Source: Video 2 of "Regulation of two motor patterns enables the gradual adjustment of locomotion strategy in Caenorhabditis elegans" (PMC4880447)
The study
The authors film adult worms, deprived of food for 1 h, crawling on agar in a gas-flow arena where oxygen can be changed, and analyse body posture mathematically.

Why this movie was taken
It animates the posture analysis for one wild type (N2) worm. Oxygen drops from 21% to 10% at time 0 (dashed line). Top row, left to right: the original bright-field image, then computer-drawn silhouettes for the "undulation mode" (posture rebuilt from principal components 1-2), the "turning mode" (components 3-24) and the full reconstruction. Below, three kymographs show body posture, undulation mode and turning mode over the whole recording: 24 inter-segment angles from head (1, top) to tail (24, bottom), with red and blue for bends of opposite sign, in radians. A red vertical line marks the current time. The black arrows probably mark example time points; the caption does not explain them. Real-time playback, 10 frames per second, -35 s to 70 s. No scale bar.

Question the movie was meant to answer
How do the worm's posture and its two computed components look over time, before and after the oxygen change?

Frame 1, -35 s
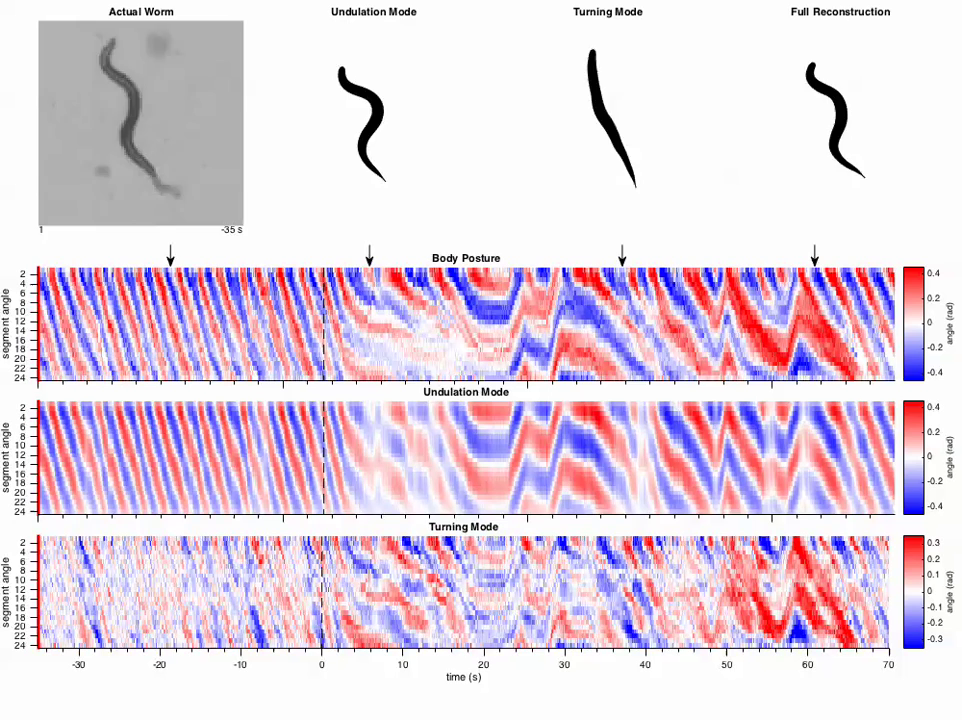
An adult *C. elegans* crawls by passing dorsoventral bends along its body. In established models, cholinergic motor neurons contract body-wall muscle on one side while GABAergic neurons relax the other, and stretch feedback helps each bend recruit the next segment. B-type motor neurons drive forward waves from head to tail, and A-type neurons drive reversals. Turning requires extra bending on top of this rhythm, and the analysis separates the two computationally; the modes are not themselves distinct circuits or muscles.

The experiment asks how this motor output reorganizes when oxygen falls from 21% to 10%. From other work, BAG neurons are activated by falling oxygen, while URX, AQR and PQR respond to rising or high oxygen, so the drop should shift the balance of sensory drive in this briefly starved worm.

At -35 s the worm is still at 21% and in steady forward crawling. Its body holds a smooth S that the undulation mode nearly reproduces alone, while the turning silhouette is almost straight. One posture cannot give direction, but the regular bands running from head to tail, repeating every two to three seconds until time 0, show forward waves. Turning signal in this period is weak and patchy, so the worm is probably making only small steering corrections.

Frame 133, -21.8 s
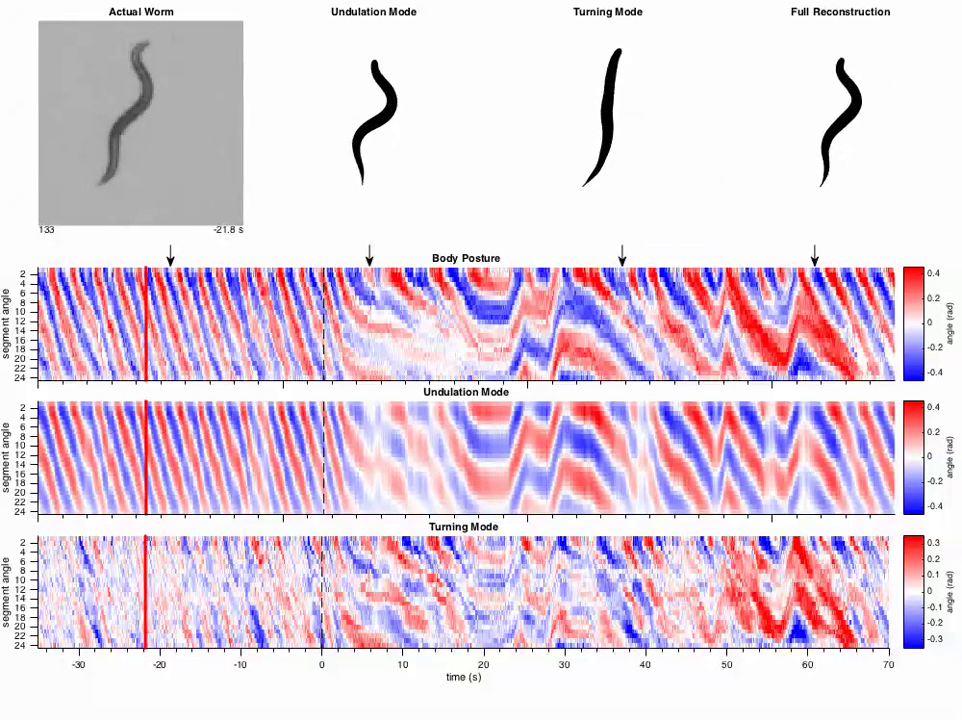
The worm keeps crawling forward at 21% oxygen and makes a gradual turn without breaking its rhythm. About five undulation cycles pass from head to tail, and marks on the agar slip back from head toward tail as the camera follows the animal, confirming forward travel at roughly 0.17 body lengths per second.

Around -29 s the turning silhouette briefly curves into an arc, then straightens as the body axis drifts to a heading about 30° from the first. The matching turning signal starts near the head at about -30 s and reaches the tail about two and a half seconds later, alongside the undulation. Probably head and neck motor neurons added an asymmetric bend, as SMD neurons do in other work (PMC6010301), and the body wave carried it backward so that each segment followed the head's track.

This revises my description of pre-shift turning as only weak and patchy: it includes at least one coherent bend. As oxygen has not yet changed, this is baseline steering.

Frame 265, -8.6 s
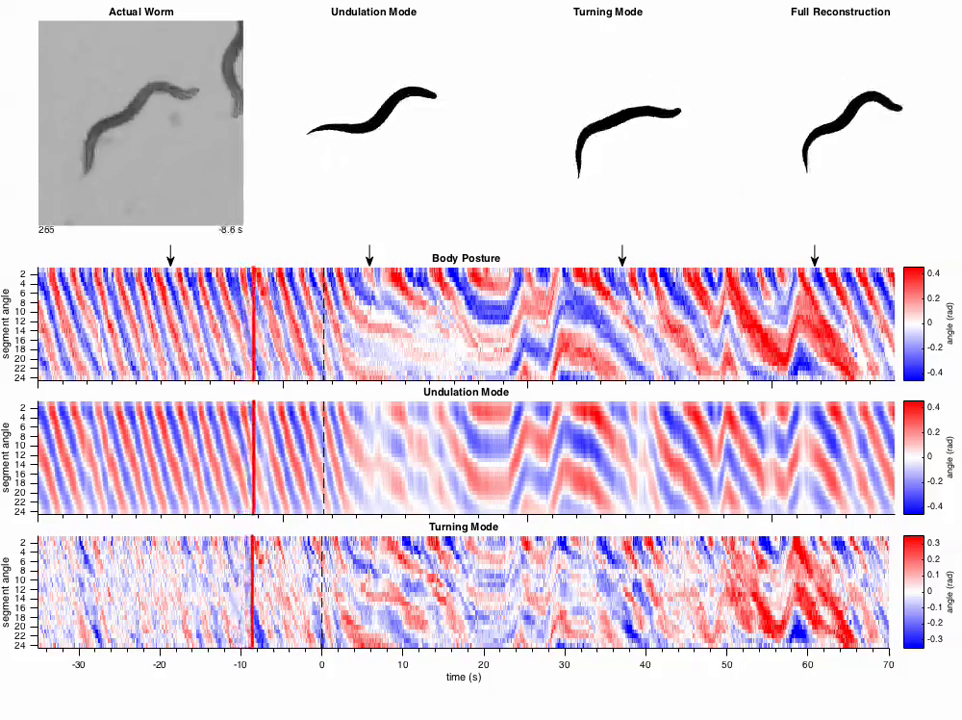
The worm is still at 21% oxygen and crawling forward, and it ends this interval with a second, sharper baseline turn. About five undulation cycles run from head to tail with little change in rhythm. Until about -17 s the turning silhouette is almost straight, so the rhythm alone explains nearly all of the posture.

By -10.8 s the turning silhouette is curved in its front half. By -8.6 s its strongest bend is near the tail, while the front of the body has swung round by roughly 60°. A bend that moves rearward while undulation continues supports the earlier idea that head and neck muscles add an asymmetric bend and the body wave carries it back. The turning signal near the tail has the same sign as in the first turn, so the worm probably bent toward the same side of its body.

A second worm lies ahead at -8.6 s, but no contact is visible. Chemical attraction is possible, but one turn cannot separate it from spontaneous steering.

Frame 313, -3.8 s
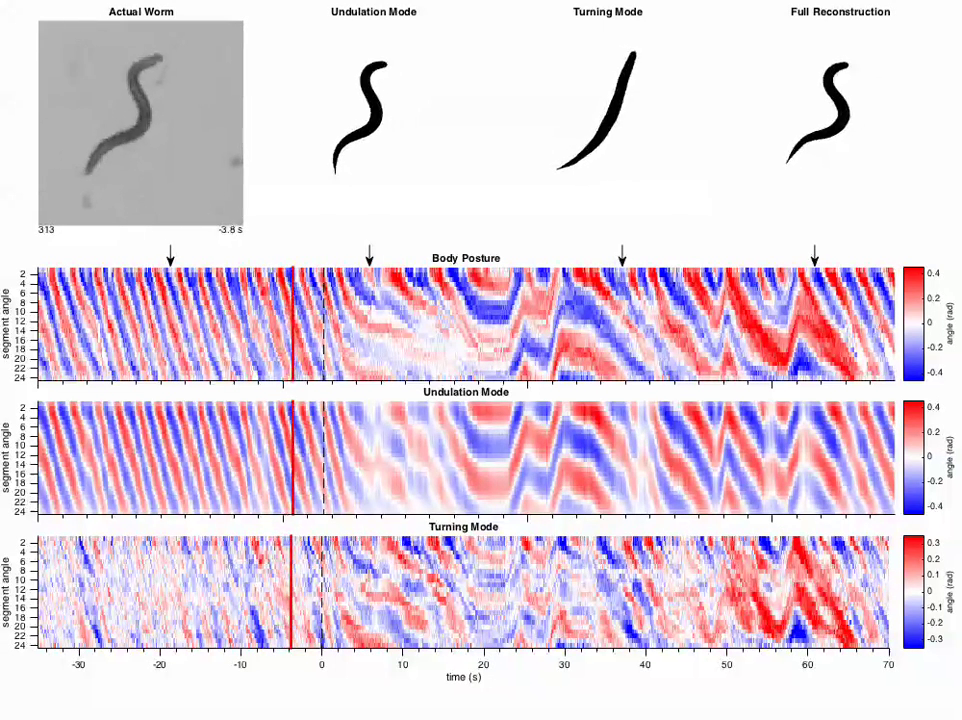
Still at 21% oxygen, the worm keeps crawling forward and reverses its last steering correction. At -7.8 s its turning posture carries two opposite bends: the previous bend is leaving at the tail while the head curves the other way. The body then follows the head, its axis swinging back by about 30° around -3.8 s, so most of the last turn is undone. Opposite bends can share one body because each is probably added near the head and passed rearward.

The second worm slides past on the outer side of this turn, probably crawling the opposite way. The tracked worm's head nearly meets or briefly touches it at -6.2 s, yet the body wave continues without the reversal that nose touch often triggers in other work. The turn begins before this encounter, so contact cannot have started it. Turning away weakens my suggestion of attraction; avoidance and spontaneous steering both remain possible. About two undulation cycles pass with little change in rhythm, leaving a clear forward-crawling baseline just before the oxygen drop.

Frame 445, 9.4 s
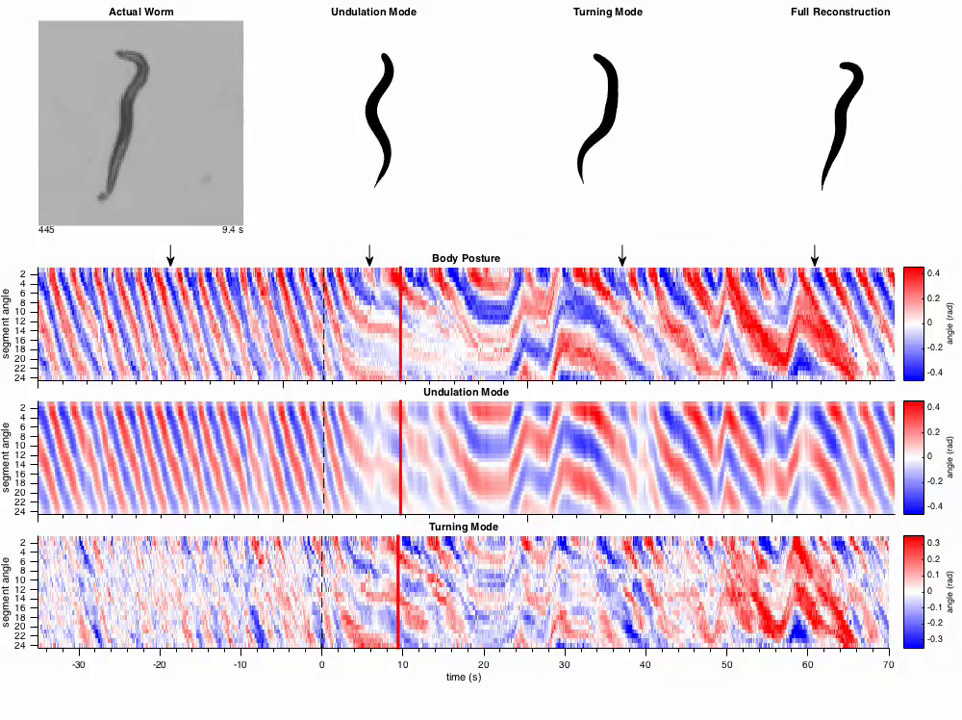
After the drop to 10% oxygen, the worm brakes and nearly stops. Waves still travel from head to tail at about their old rate for the first two seconds, then slow sharply from about 2.5 s. Crawling falls from about 0.17 body lengths per second to half that by 3.5 s and to 0.01-0.02 at 5-7 s, as the body straightens and holds shallow, nearly fixed bends. No reversal occurs.

The head is less restrained: by 9.4 s it has swung into a sharp hook while the rest of the body stays almost straight. Head motor circuits are therefore still active, but their bends no longer spread as a full-body wave. This fits BAG-dependent slowing on the same 21% to 10% step in other work (PMC3650002), probably through reduced forward-command or B-type motor drive. Energy shortage is unlikely, as worms prefer 5-10% oxygen and tolerate much less; a spontaneous pause remains possible.

The stronger turning signal does not mean a completed turn. At 9.4 s the two modes carry opposing bends in the rear body that largely cancel, because two undulation components cannot describe a head-only bend.

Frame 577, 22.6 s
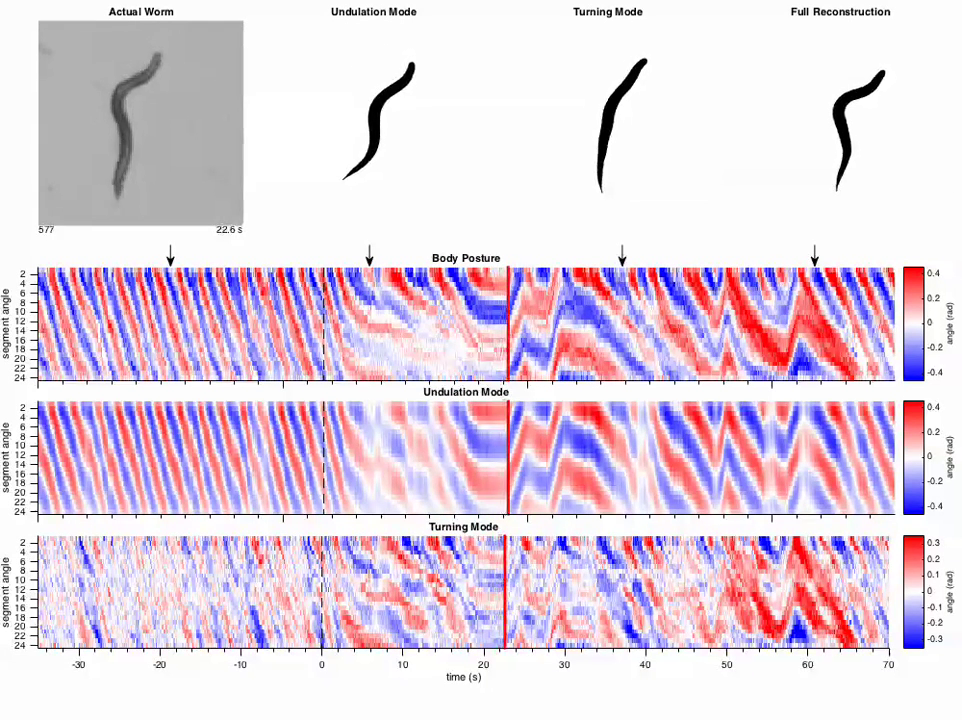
The worm stays almost stopped at 10% oxygen, passing from head searching with a quiet body into a held bend. Until about 16 s its head swings from side to side as widely as before the drop while the rear body stays nearly straight, and the animal creeps at no more than about 0.05 body lengths per second. Successive head bends move slowly backward and mostly fade near midbody, which refines my earlier statement that they no longer spread. The head rhythm has slowed too, to about five seconds per cycle against two and a half before. Head motor circuits are therefore probably still rhythmic but slower, while B-type motor neurons receive too little forward drive to relay each bend to the tail.

Near 17-18 s a deeper bend enters the front body and the worm edges forward briefly. From about 19 to 22.5 s this bend stays in place, with the head curved the opposite way and no advance at all. The undulation signal is strong again, but its bands are level: there is bend amplitude without a travelling wave, so no thrust. Sustained muscle tone or stretch feedback may hold this posture. So long a stop makes a brief spontaneous pause less likely.

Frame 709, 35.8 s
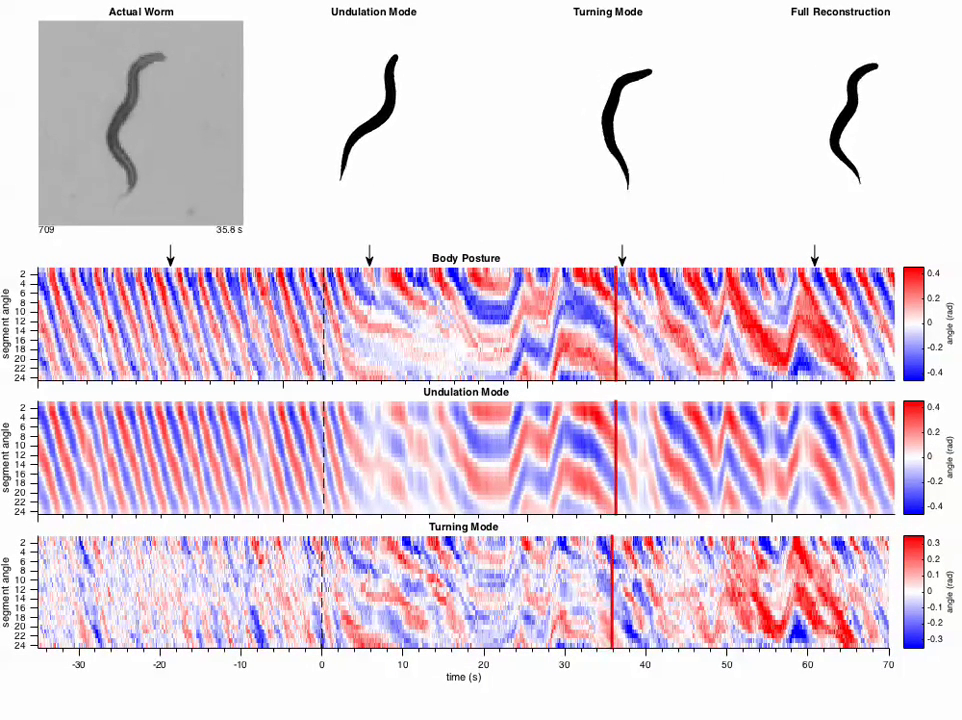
The worm leaves its stop with two short reversals at 10% oxygen, then resumes forward crawling slowly. The bend bands tilt from tail toward head at about 23-25 s and 28-29 s, with a brief weak drift the other way between them. Reversal circuits (AVA-type command neurons driving A-type motor neurons in other work) have probably taken control in these bursts. The bands climb much of the body in under two seconds, so the muscles can still work quickly, which strengthens the argument that the earlier slowing was neural rather than an energy shortage. The turning silhouette stays almost straight, and no deep omega turn follows.

From about 30 s bends again travel from head to tail, but each takes many seconds, and a mark behind the worm slips back only slightly by 33.6 s. Forward drive is probably back but weak. By 35.8 s the worm hooks its head sharply and the turning silhouette curves with it, suggesting that head bending is again uncoupling from the slow body wave.

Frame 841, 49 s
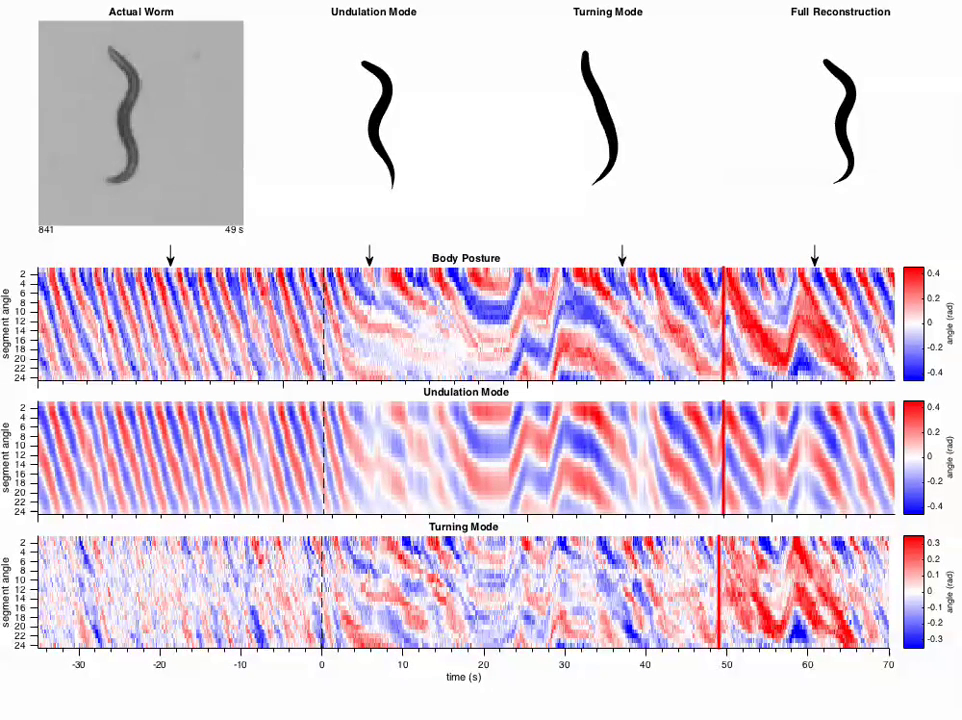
The worm passes from head searching through a bout of coordinated forward crawling into another short reversal, all at 10% oxygen. Until about 40 s its head bends one way and then the other while the rest of the body flattens and the undulation signal fades, so the uncoupling suspected at 35.8 s was real but lasted only seconds. A turning bend still drifts rearward and curves the tail at 38 s, so the body was relaying some head bends.

Near 40-41 s the worm moves forward at its pre-drop speed for about a second, and deep bends again travel from head to tail. The rhythm then settles at over five seconds per cycle against about two and a half before the drop, and crawling falls back to less than half its earlier speed. B-type motor drive has probably recovered only partly. The turning silhouette is fairly straight at 42-45 s, while the body axis gradually swings by about 35° by the end.

At about 48 s the bands tilt toward the head again, and at 49 s the worm is probably reversing. This third switch suggests that forward and reversal command circuits are competing, rather than forward drive recovering steadily.

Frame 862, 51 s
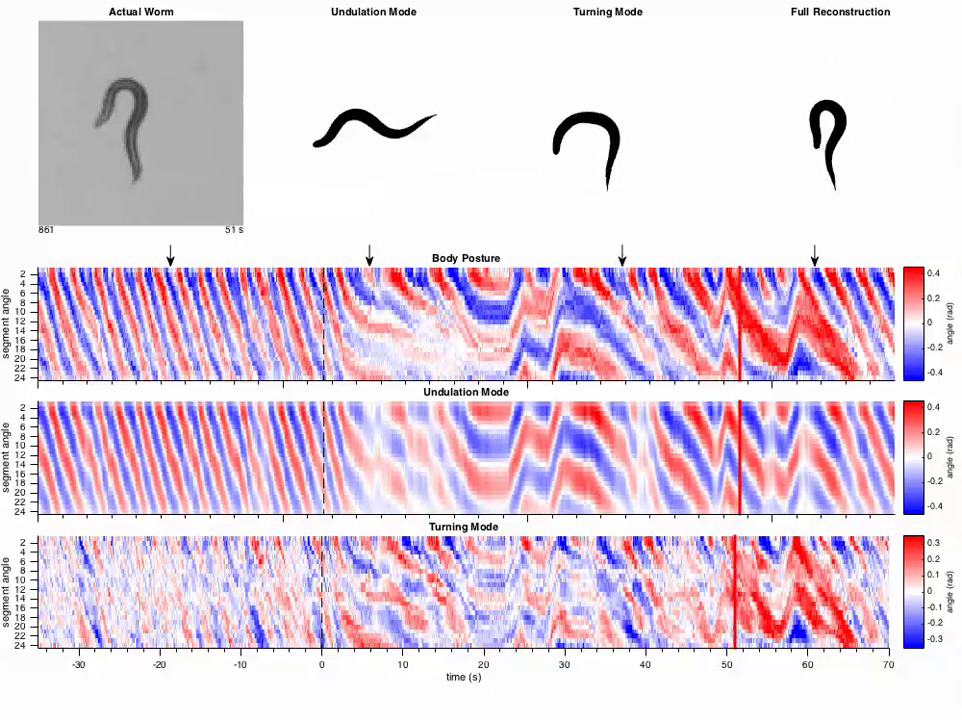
The worm ends its third reversal and goes into a deep, omega-like turn, still at 10% oxygen. The bend bands tilt toward the head until about 49.5 s and then tilt toward the tail, so wave direction flips back to forward. As this happens the head curls over, and by 51 s the front body has folded until the head points back toward the tail, without touching it.

The turning silhouette goes from gently curved to a strong hook in two seconds, while the undulation silhouette keeps an ordinary S, so the fold is extra one-sided bending added to the rhythm. Its sign is opposite to the baseline turns near -29 and -9 s but the same as the swing-back that followed them, so the worm had already steered gently toward this side. In other work, SMD and RIV neurons are implicated in such post-reversal turns, usually ventral (PMC3614513); this movie cannot show which side is ventral.

Unlike the first two reversals, this one leads to a large reorientation, probably as part of local search. Such fast, deep bending again argues against muscle energy shortage.

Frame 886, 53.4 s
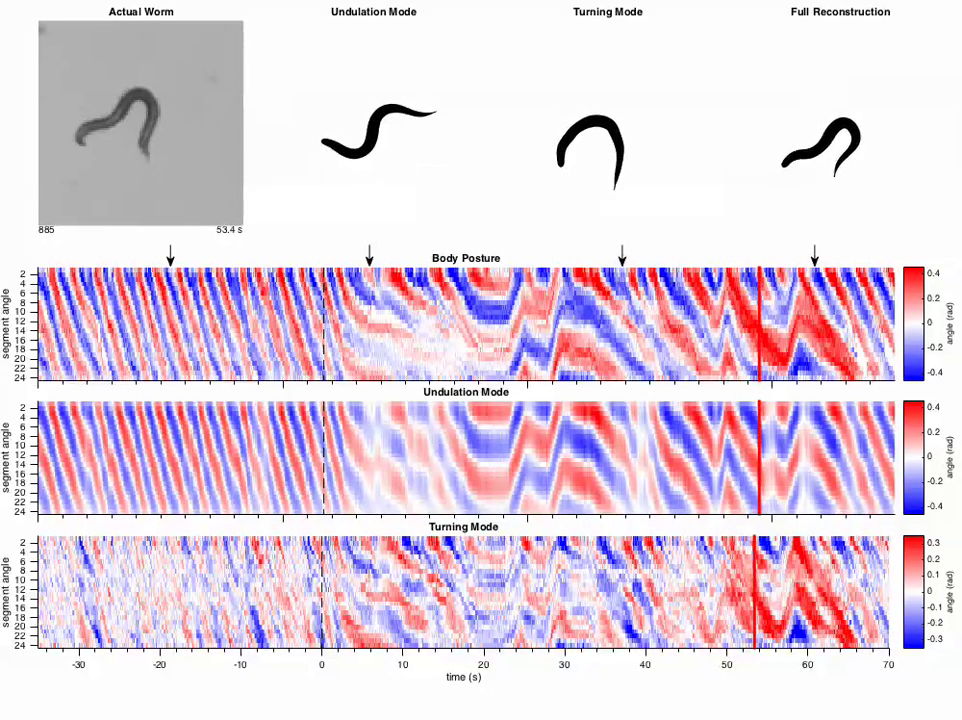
The worm comes out of the deep turn by crawling forward through it, still at 10% oxygen. The fold never closes into a full omega loop. From about 51.2 s the head swings to the opposite side, away from the tail, while the deep bend moves from the front third to just behind midbody and the tail advances behind it.

The front of the body now points more than 90° away from the direction of the rear. Head motor neurons have probably switched to the opposite side, while B-type neurons and stretch feedback pass the existing bend rearward. At that rate the bend would need about nine seconds to cross the body, against about four before the drop, so forward drive is still well below its pre-drop level.

The turning silhouette stays strongly arched as the undulation silhouette changes phase, so the one-sided bending outlasts the head swing that began it. By 53.4 s the head tip hooks back toward the side of the fold, showing that the head is still swinging from side to side.

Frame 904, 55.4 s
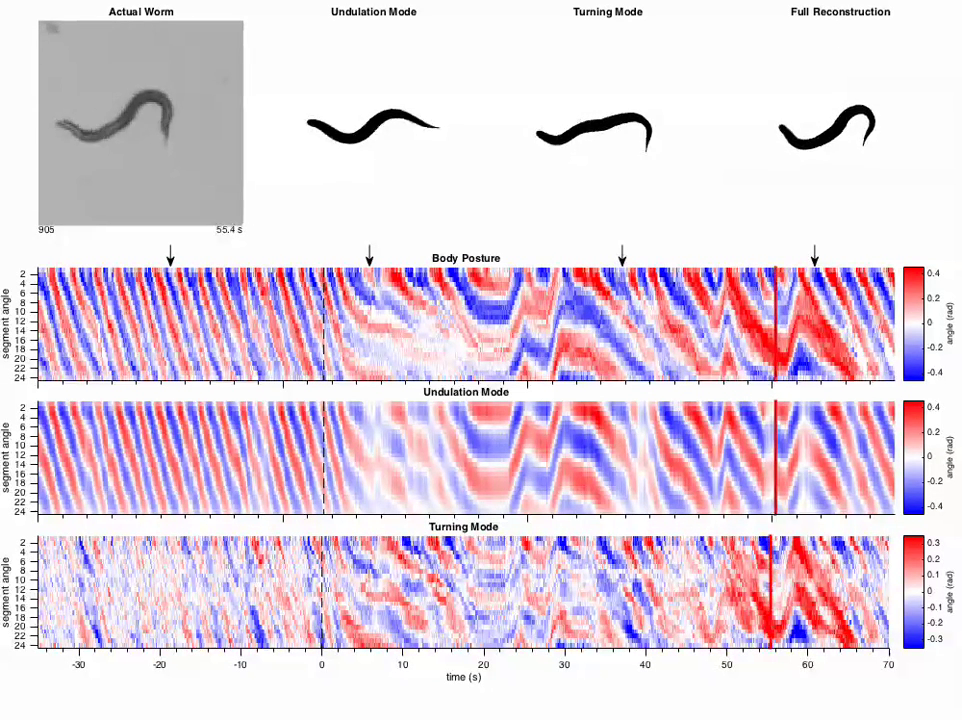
The worm is letting its deep turn run out toward the tail while its head steers the other way, still at 10% oxygen. At 53.8 s the head swings back toward the fold side. From 54.2 s it reverses, and by 55.4 s the head has swung outward by very roughly 90°, undoing part of the turn. Opposing head motor neurons probably alternate to keep this search going, with each new bend entering ahead of the old one.

The fold itself moves only from just behind midbody to the edge of the rear quarter, about half as fast as in the preceding seconds, and the tail advances little. B-type drive and stretch feedback are therefore probably relaying the bend weakly.

The turning silhouette opens from an arch into a fairly straight front with a hooked tail, so the one-sided bend now sits mainly at the rear. The undulation silhouette flattens near 54.5 s and then regains a modest S, so body rhythm is fluctuating rather than steadily recovering.

